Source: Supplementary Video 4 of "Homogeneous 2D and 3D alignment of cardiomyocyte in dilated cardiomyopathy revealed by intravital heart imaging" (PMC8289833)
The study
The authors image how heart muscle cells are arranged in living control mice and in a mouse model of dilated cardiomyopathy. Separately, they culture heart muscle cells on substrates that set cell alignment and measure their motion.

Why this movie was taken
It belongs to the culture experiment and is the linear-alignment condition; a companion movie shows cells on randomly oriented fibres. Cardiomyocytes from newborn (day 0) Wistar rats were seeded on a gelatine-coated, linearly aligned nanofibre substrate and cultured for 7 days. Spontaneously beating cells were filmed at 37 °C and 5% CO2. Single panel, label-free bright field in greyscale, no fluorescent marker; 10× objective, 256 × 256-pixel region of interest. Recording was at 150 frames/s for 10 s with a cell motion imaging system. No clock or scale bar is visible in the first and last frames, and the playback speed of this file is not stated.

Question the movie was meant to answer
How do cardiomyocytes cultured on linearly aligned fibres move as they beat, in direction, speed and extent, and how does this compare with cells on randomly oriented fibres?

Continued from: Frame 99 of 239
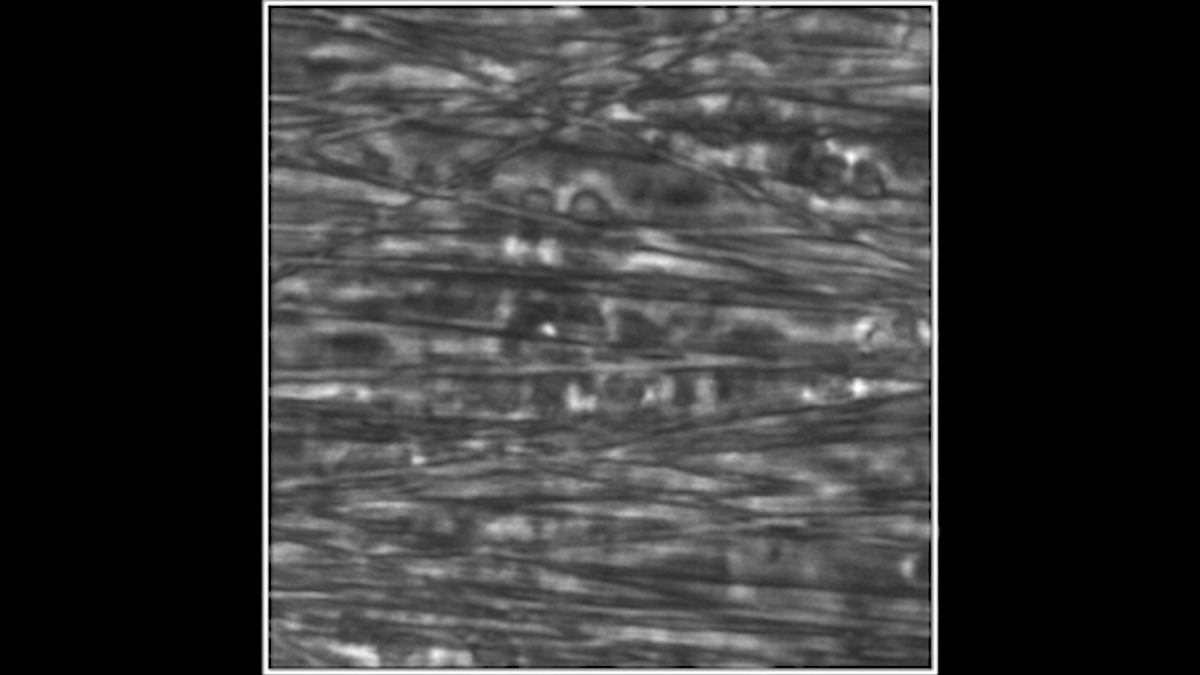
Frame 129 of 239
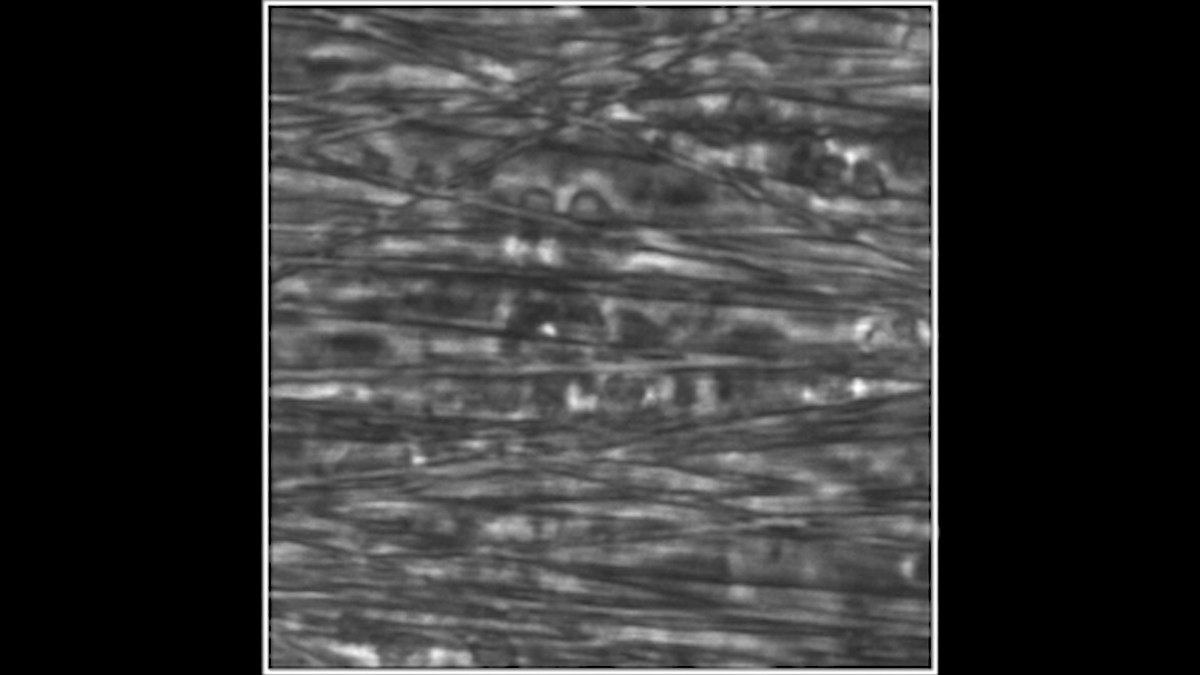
The myocytes that twitched are most likely back in diastole, with calcium low and the pacemaking cells slowly depolarising toward their next threshold. The last slow creep fades during this interval. The refractile edge in the mid-field strip, its rounded body, the cells across the fibre that had moved inward, and neighbouring strips are back at their starting positions to within a few hundredths of the beat's extent.

This settles the relaxation reading: both sides of the contracted region return and then stay, so no continuing pull from the stretched side is needed. Elastic recoil restored the cells to their resting length without visible lasting deformation. Another twitch of similar size would have been noticed.

The pause is unsurprising: the cells were quiet for nearly eighty frames before their first visible beat, so a regular rhythm would not bring another yet. One beat cannot show whether the rhythm is regular.

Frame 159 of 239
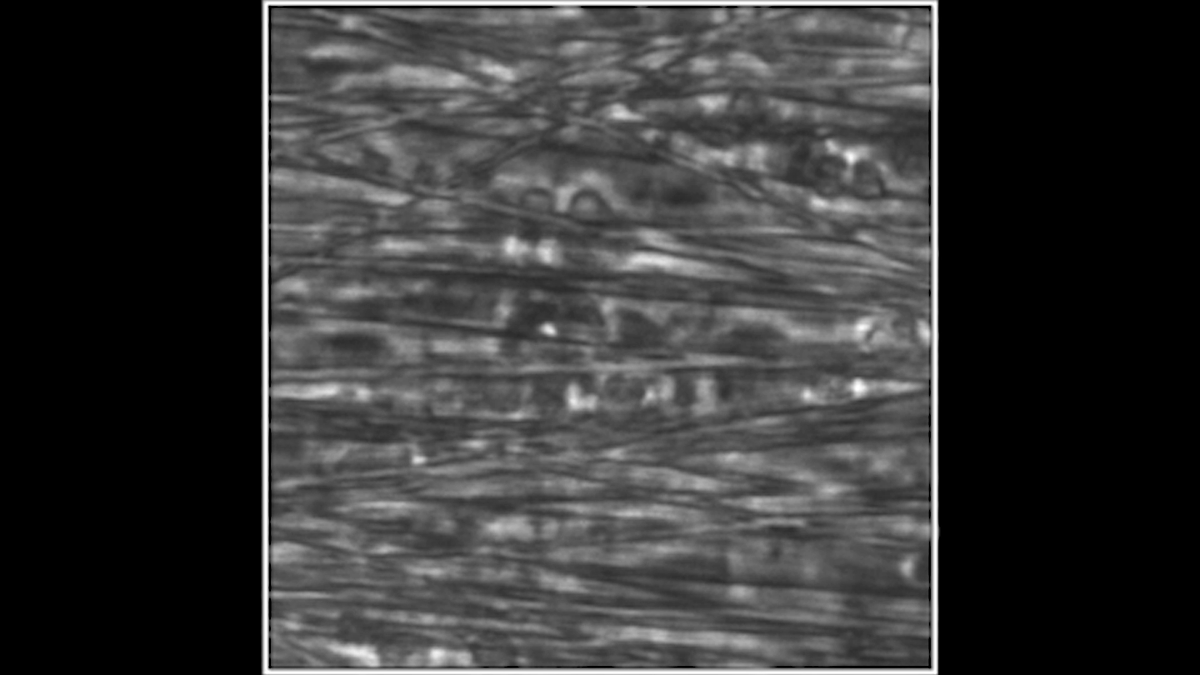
The myocytes that twitched remain at rest, most likely still in diastole, with calcium held low and pacemaking cells drifting toward threshold. The refractile edge and rounded body of the mid-field strip, the small bright spots in neighbouring strips and the paired bodies by the oblique fibres all keep their positions along and across the fibre axis. A second twitch as long as the first would have shown.

The pause now puts a limit on pacing. About 80 frames, or 40 distinct images, have passed since the first visible movement without another beat. If the images are consecutive recordings, that is just under 0.3 s; if ten seconds are condensed, it is over 3 s. Neonatal rat cultures have been reported to beat anywhere from about 0.3 times per second (PMC5335656) to 2.5 times per second on aligned nanofibres (PMC6189938), so the pause itself cannot tell which applies. The twitch's own duration, which points to skipped images, is the better guide and favours a slower rhythm.

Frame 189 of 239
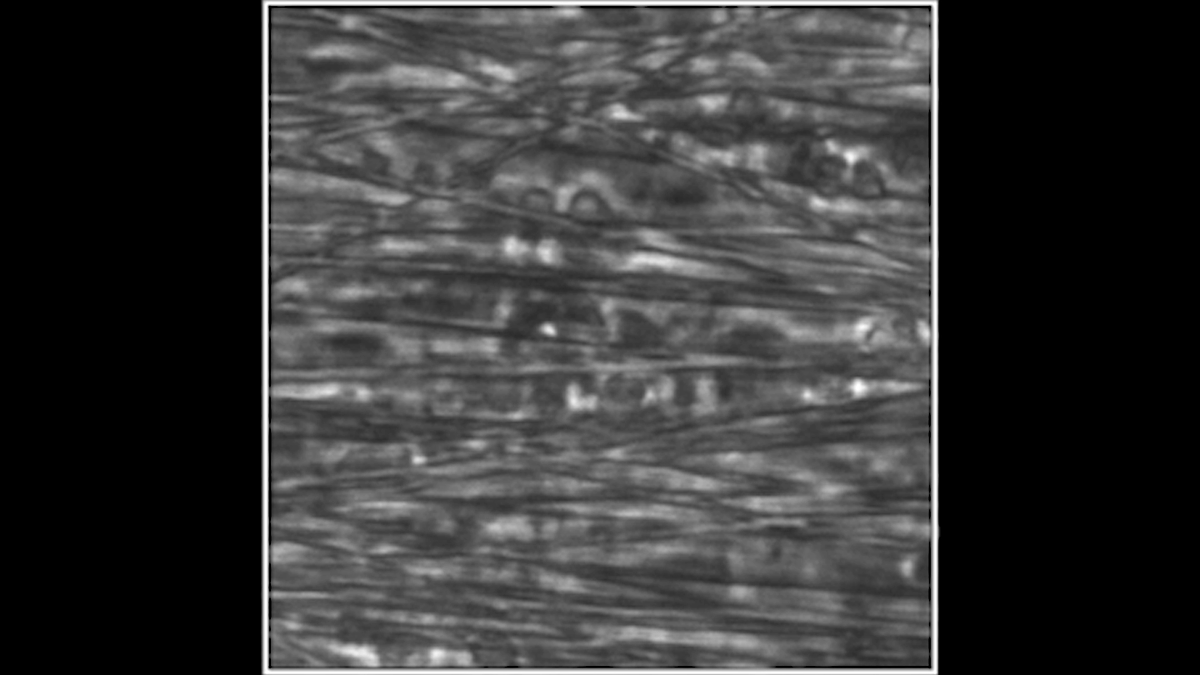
The myocytes that twitched are still quiet, most likely in diastole with few cross-bridges attached. The refractile edge and rounded body of the mid-field strip, the small bright spot there, and the paired bodies by the oblique fibres keep their positions and spacing to within flicker. A twitch like the first would have been noticed.

About 110 frames, or 55 distinct images, have now passed since the first visible movement. If the images are consecutive recordings, that is just under 0.4 s; if ten seconds are condensed, it is about 4.6 s. The first would allow a fast culture and the second would mean slow or irregular firing.

No other group has visibly beaten on its own schedule either, so the cells that contracted together also rest together. The remaining cells may be resting myocytes, fibroblasts, or myocytes whose contractions are too small to resolve; stillness cannot separate these.

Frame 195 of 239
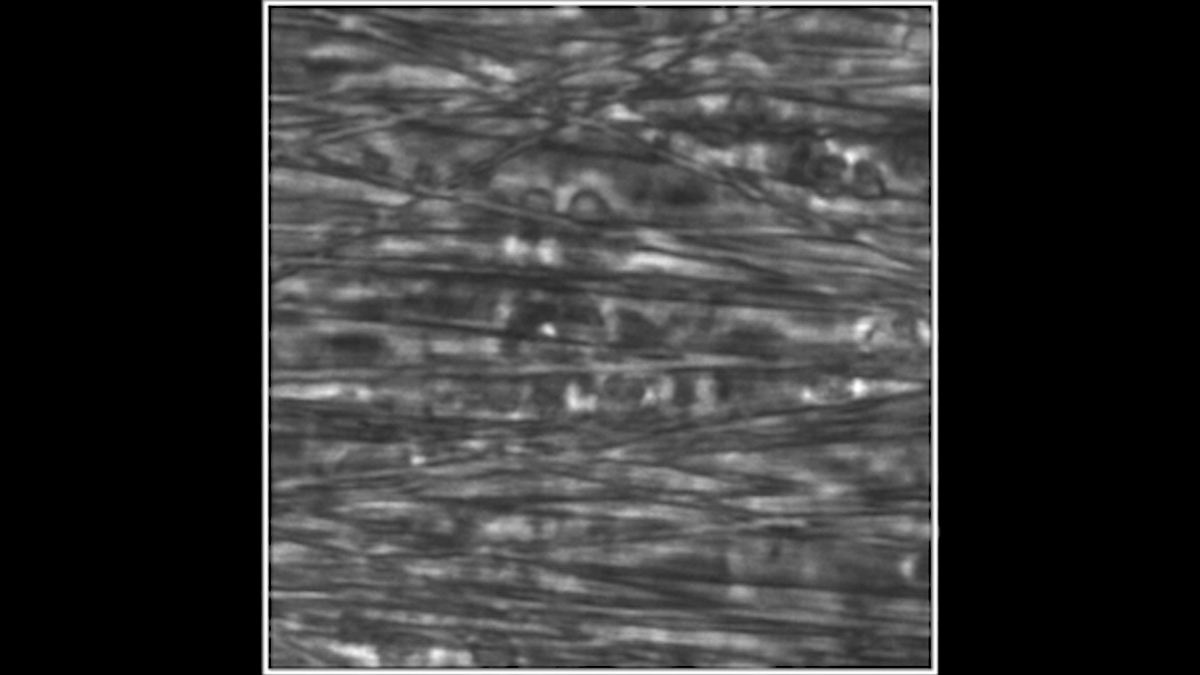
The myocytes have just started a second beat. They stay at rest until about frame 193, then in the last image the same regions begin to move together: the refractile edge of the mid-field strip, the small bright spot beside the rounded body, the next patch and the cell body in the neighbouring strip take a first small step along the fibre axis, about a tenth of the first beat's extent, while the far end of the strip and the cells across the fibre step the opposite way.

One image could be flicker, but this step matches the first beat's opening in direction and pattern and is far larger than the variation seen at rest. Probably calcium has begun to rise, and the first cross-bridges are taking up slack.

The onsets are about 116 frames, or 58 distinct images, apart. That is about 0.4 s, or 155 beats per minute, if the images are consecutive recordings, and nearly 5 s if ten seconds are condensed. The twitch's duration makes the first unlikely, so the true interval probably lies between.

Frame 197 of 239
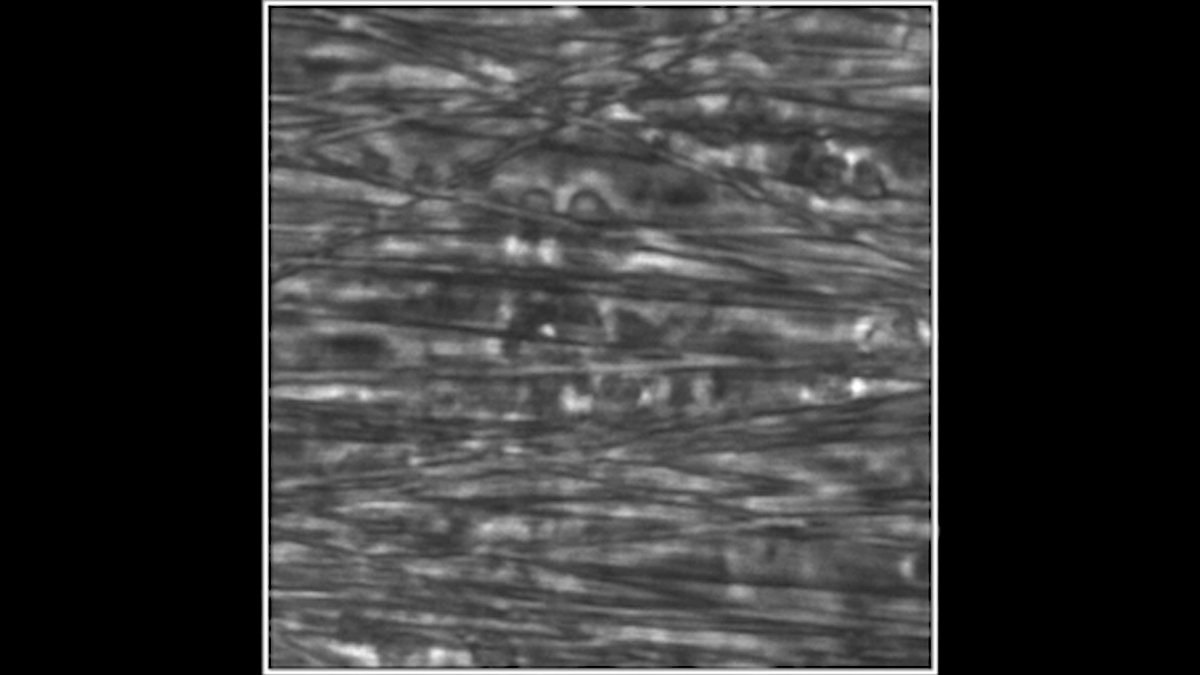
The myocytes are now in the fast part of their second stroke: about half of the full displacement happens within this interval. The bright refractile edge and the small spot at the rounded body's far end slide together along the fibre axis, the next patch follows slightly less, and the cell body in a strip on the near side goes as far as the edge. The strip's opposite end and the cells across the fibre beside it move the other way, into the compressed region, so myocytes there are probably shortening again as calcium rises, stretching the material on the rounded body's side.

The same groups are thus recruited again, in step within one image, supporting a spontaneous repeating beat and full recovery after the first. Patches separated by nearly still cells join in together, which is easier to explain by electrical coupling than by one group pulling the others, though mechanical links through fibres are not excluded. One interval cannot show regularity.

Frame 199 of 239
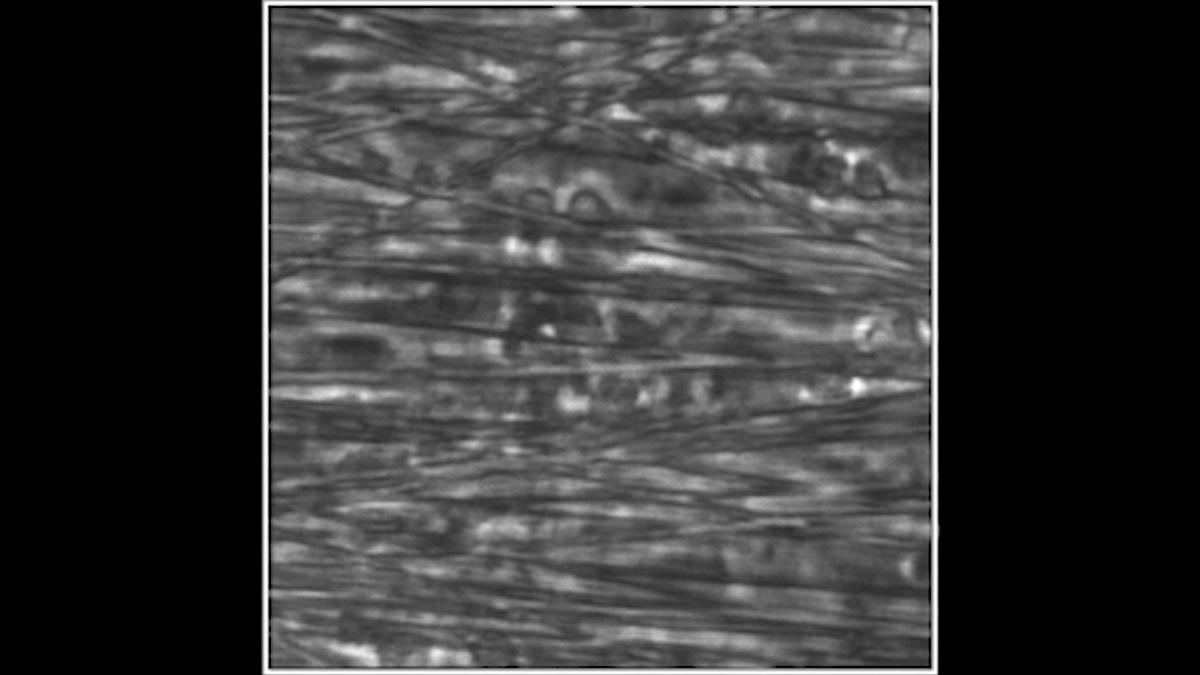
The myocytes are still in the shortening stroke of their second beat, now about nine-tenths complete and slowing. The bright refractile edge, the rounded body and the small spot at that body's far end slide further the same way along the fibres with their spacing nearly unchanged, and with a sideways component about a quarter as large. The strip's opposite end continues toward them, so the shortening is spread through the compressed region, while the side beyond the rounded body lengthens.

The cell body in the nearby strip on the same side again moves by a similar amount. Across the fibre on the other side, cells beside the compressed region move inward against it, and the dark body between two refractile edges is again shortened by about 5%; the paired bodies near the oblique fibres barely follow. Calcium is probably still high enough to keep myosin cycling.

The second stroke thus repeats the first in axis, direction and recruited cells, suggesting that fixed attachments and cell arrangement shape the motion.

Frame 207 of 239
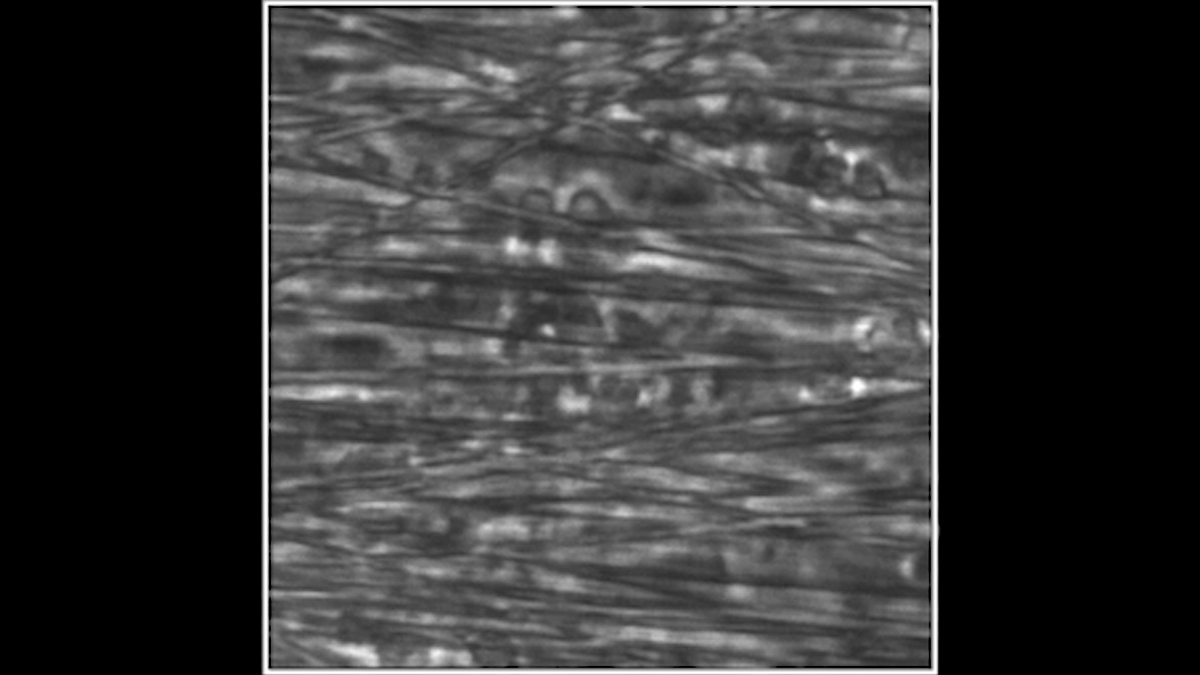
The myocytes complete their second stroke, peak near frame 203 and, by the end of the interval, are clearly relengthening. The bright refractile edge and its rounded body first finish their shift, to the same extent as in the first beat, and then slide back along the fibres by about a fifth to a quarter of that distance. The cell body in the nearby strip and the inward-moving cells across the fibre turn back at the same time.

As before, the summit is rounded rather than held: motion stays within about a tenth of its maximum for about four distinct images. Cross-bridge force is probably balanced only briefly by stretched neighbours, adhesions and fibres before falling calcium lets the elastic load win. Equal peak size in both beats suggests that activation and load were much the same each time, as expected if the sarcoplasmic reticulum had refilled during the pause, though this is not measured.

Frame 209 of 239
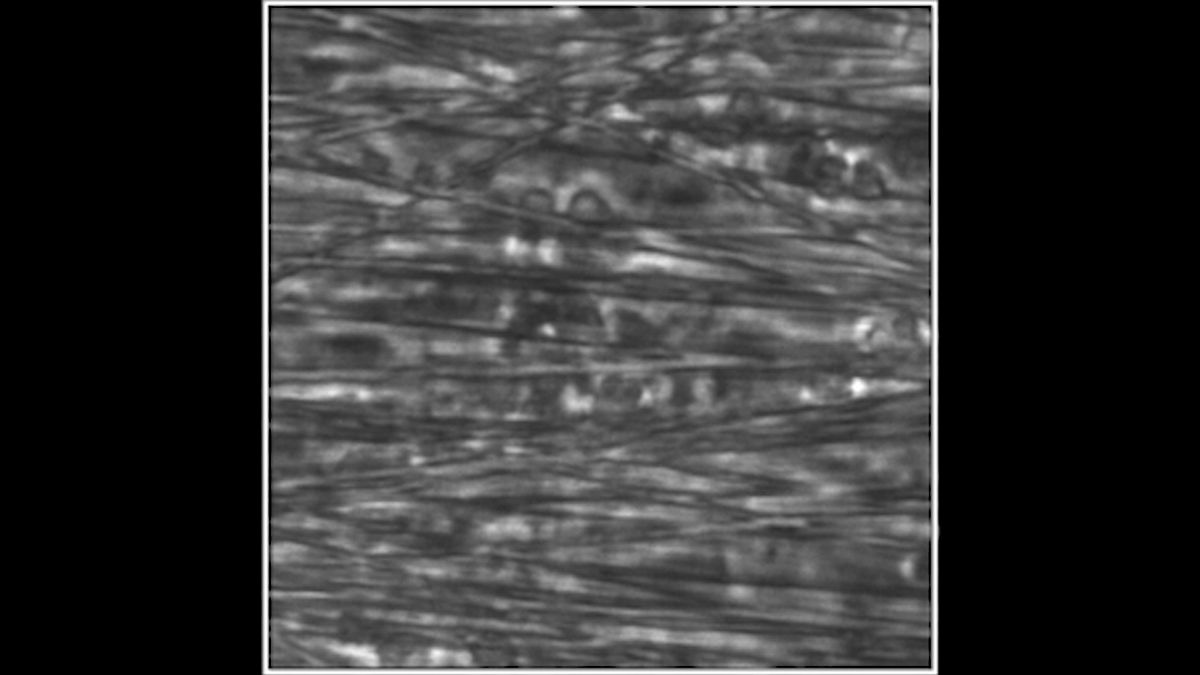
The myocytes are in the fastest part of their second relaxation, giving back nearly a third of the full displacement within this interval. The bright refractile edge slides along the fibre axis against the direction of the stroke. The small spot at the rounded body's far end follows by slightly less, so the rounded body is carried back almost as a unit. The cell body in a strip on the same side returns about as far as the edge, while the cells across the fibre that had moved inward retreat outward and the paired bodies stay nearly still.

Calcium has probably fallen enough for cross-bridges to detach faster than they form, letting stretched neighbours, titin and adhesions pull the shortened cells out.

The steepest return falls about 13 frames after the first visible movement, as in the first beat. The fastest recoil step is again only about two-thirds of the fastest stroke step. That repeat, and the simultaneous retreat on both sides, favour relaxation over a separate pull from the stretched side.

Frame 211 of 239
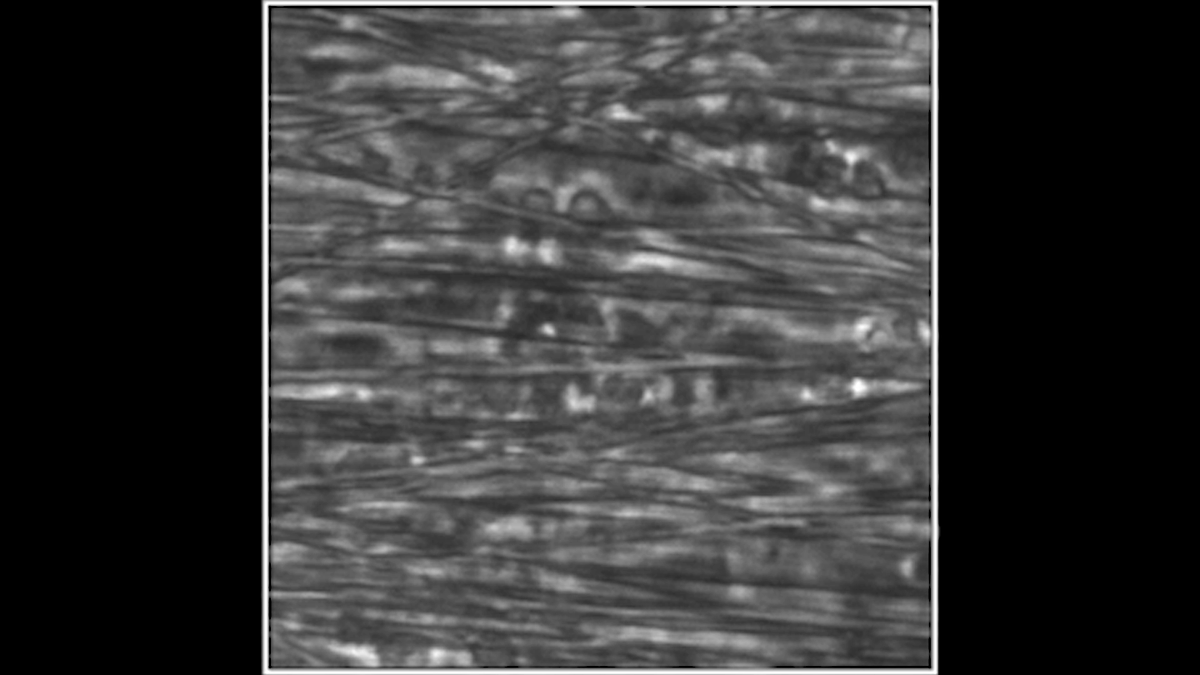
The myocytes are still relengthening after their second beat, but more slowly: displacement halves, to about a quarter of its peak. The bright refractile edge and the small spot at the rounded body's far end slide back together along the fibres, and the next refractile patch follows by rather more than half as much, so the stretched side is shortening back. The compressed side opens out at the same time, as expected if its sarcomeres are lengthening, with the cells across the fibre retreating outward.

Calcium is probably still falling and cross-bridges detaching, while titin, adhesions and stretched neighbours restore length. The cell body in the near strip reaches its resting position slightly ahead of the edge, as in the first beat, which suggests that local load or local calcium removal sets the finishing order. The return stays along the fibre axis and within the groups that contracted.

